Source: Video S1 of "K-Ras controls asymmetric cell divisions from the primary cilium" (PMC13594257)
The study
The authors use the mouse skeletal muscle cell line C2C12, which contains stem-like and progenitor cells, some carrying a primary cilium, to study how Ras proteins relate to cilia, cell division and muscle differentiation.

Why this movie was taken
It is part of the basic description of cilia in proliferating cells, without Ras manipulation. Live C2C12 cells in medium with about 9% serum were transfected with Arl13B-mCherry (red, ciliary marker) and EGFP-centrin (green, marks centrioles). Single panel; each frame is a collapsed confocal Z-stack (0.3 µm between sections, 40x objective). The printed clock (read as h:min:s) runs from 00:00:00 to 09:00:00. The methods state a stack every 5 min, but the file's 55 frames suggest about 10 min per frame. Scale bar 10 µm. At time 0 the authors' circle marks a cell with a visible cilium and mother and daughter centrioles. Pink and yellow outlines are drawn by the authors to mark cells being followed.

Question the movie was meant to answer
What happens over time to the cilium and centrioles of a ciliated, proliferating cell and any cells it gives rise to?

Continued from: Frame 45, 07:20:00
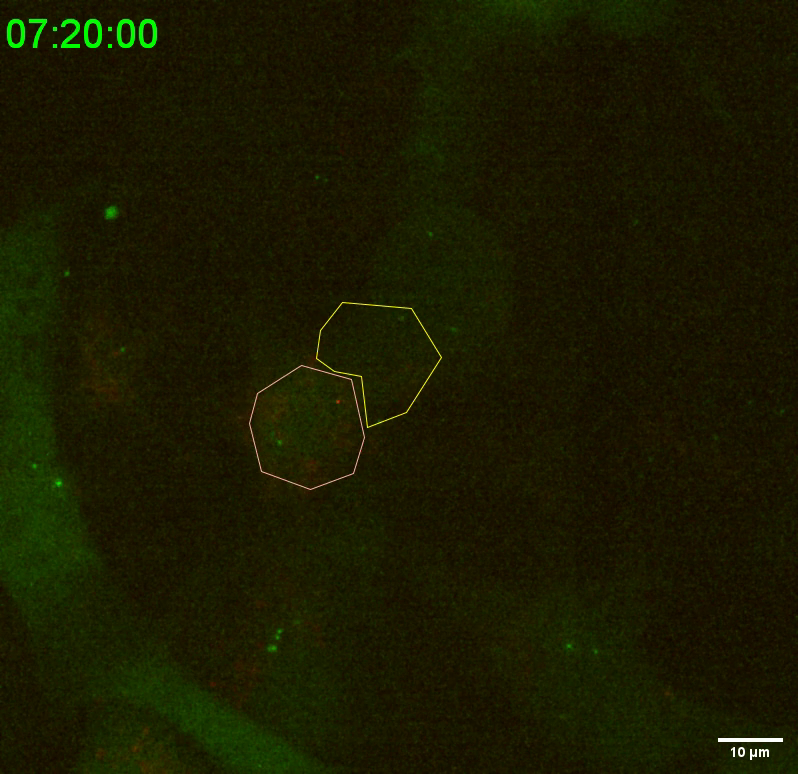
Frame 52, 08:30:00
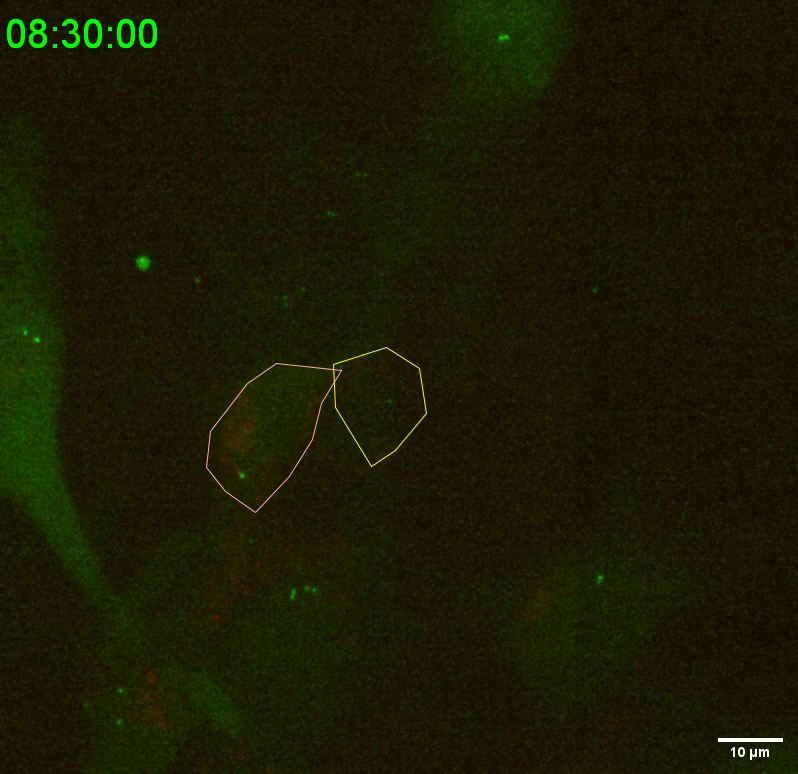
The pink-outlined daughter probably rebuilds a primary cilium, now clear at 5.5–6 h after division. From 7:30 to 8:00 only a faint Arl13B trace touches its centrin foci; at 8:10 a thin, curved streak of about 4 µm ends on them, at 8:20 it is about 3 µm, and at 8:30 a streak of about 4 µm, brightest at its base, meets the bright focus. It adjoins perinuclear Arl13B membrane, so a membrane strand remains possible, but attachment in three successive frames favours a cilium, and the streak at 6:50–7:00 may have been its first sign. Two centrin foci stay within about 2 µm from 8:00, then nearly merge, fitting a G1 centriole pair with one acting as basal body. The cell also goes from compact to tapered and tilts, with the centrioles toward its lower end.

The yellow-outlined daughter, its outline absent at 8:00, is compact. Two foci inside its outline close from about 5 to 2 µm at 7:40–7:50 and then leave it, so they probably belong to an overlapping neighbour; from 8:10 one faint dot remains, with no visible cilium, so the sisters may differ. The EGFP-rich neighbour moves off with its own close pair and does not divide, so the spread foci beside it were not spindle poles.

The foci of the cell near the lower edge now form two groups about 3 µm apart, as duplicated centrosomes would.

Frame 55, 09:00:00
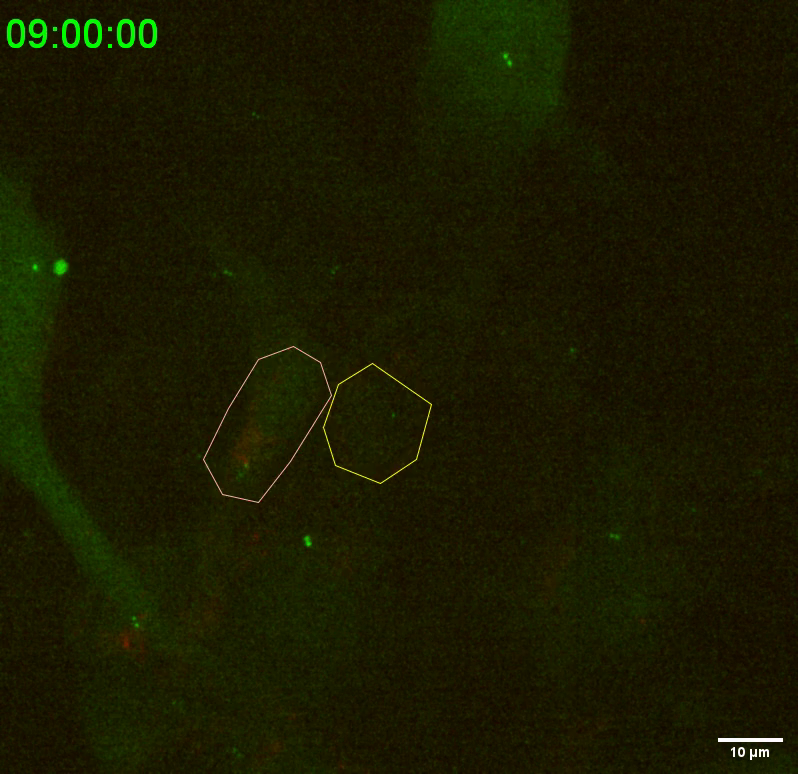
The pink-outlined daughter has probably rebuilt a primary cilium, completing a cycle of cilium loss, division and reciliation. An Arl13B streak stays attached at one end to its centrin foci while swinging from oblique at 8:30 to nearly perpendicular to its 8:40 direction by 8:50. It measures about 4 µm and bent at 8:40, and about 3 µm at 8:50 and 9:00, with little change in brightness, so it persists to the end; tilt could explain the shorter projection. That pivoting about a fixed base favours a cilium on a basal body over a membrane strand, my earlier alternative, although its far end still borders perinuclear Arl13B.

The yellow-outlined daughter still shows one faint centrin dot and no cilium. Asynchronous reciliation fits inheritance of the older mother centriole by one sister, as reported in other cultured cells (PMC3491994), but centriole age was not followed and dim signal could hide a cilium.

Near the lower edge, the neighbour's two centrin groups close from about 3 to 1 µm, so they were not separating as spindle poles. The left-hand cell's pair opens from 2 to over 5 µm by 8:50 as the cell migrates.

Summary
In this lineage, one pair of centrosomes serves ciliation and then spindle assembly. At 0:00 the circled C2C12 myoblast carries a cilium about 6 µm long on one of two centrin foci. Because it divides within three hours, it was probably already in late S or G2: each focus probably held an unresolved duplicated centriole pair, in keeping with the two dots that each daughter later resolves. The foci part to about 6 µm and return while the cilium persists at 0:40; at 0:50 it is still attached, about 4–5 µm long but half as bright, and by 1:00 it is gone. From 1:40 the foci separate, reaching about 11 µm by 2:20 as endomembranes form a ring around the presumed spindle. Cleavage falls between 2:30 and 2:40, giving each daughter one resolved pole. The daughters separate to about 27 µm by 3:40, then migrate back together. The pink-outlined daughter shows a faint Arl13B streak on its centrin focus at 6:50–7:00, then a clear one from 8:10 to 9:00. The yellow-outlined daughter shows none.

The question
The movie answers most of it. It shows clearly that a ciliated, proliferating myoblast loses its visible cilium (present 0:00–0:50, absent at 1:00), that its centrosomes then move to opposite poles (1:40–2:30), and that it divides (2:40–2:50). Cilium loss precedes division by about 1.7 h. Reciliation of one daughter is probable: a 3–4 µm streak stays on its centrin foci in all six frames from 8:10, 5.5–6.3 h after division, and pivots about its base by 8:50. Assembly may have begun earlier, about 4.2 h after division, but that first streak is faint. Whether the other daughter truly lacks a cilium, how the first cilium was lost, and which daughter inherited the old basal body remain unresolved. The pink-outlined daughter's centrin pair can be followed almost continuously, whereas the yellow-outlined daughter's identity depends more on the authors' outlines, because neighbours' centrioles cross it.

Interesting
First, the cilium keeps most of its length, dims to half at 0:50, then vanishes within ten minutes. That is at least 0.4 µm/min, faster than gradual resorption in kidney cells (about 0.02–0.03 µm/min), where shedding can follow a gradual phase (PMC6699714). Fast resorption, or dimming followed by shedding or internalisation, would fit. Confidence is moderate to low, because tilt confounds length and no detached piece appears. Imaging every 30–60 s with an axonemal marker and a surface-exposed membrane tag would distinguish these.

Second, one sister apparently reciliates first. Inheritance of the older mother centriole could bias this, as in other cell types (PMC3491994), and might make sisters differ in signalling. Confidence is low from one division; pulse-labelled centrin to mark centriole age, a cell-cycle reporter and many sister pairs would test it.

Third, centriole foci part and rejoin repeatedly, in the ciliated cell before mitosis and in migrating neighbours (nearly 9 µm, then 4 µm). This suggests a loose linker pulled by cytoskeletal forces. Confidence is high for changing spacing, low for cause; 3D tracking with rootletin or C-Nap1 labelling and acute microtubule or actomyosin inhibition would test it.

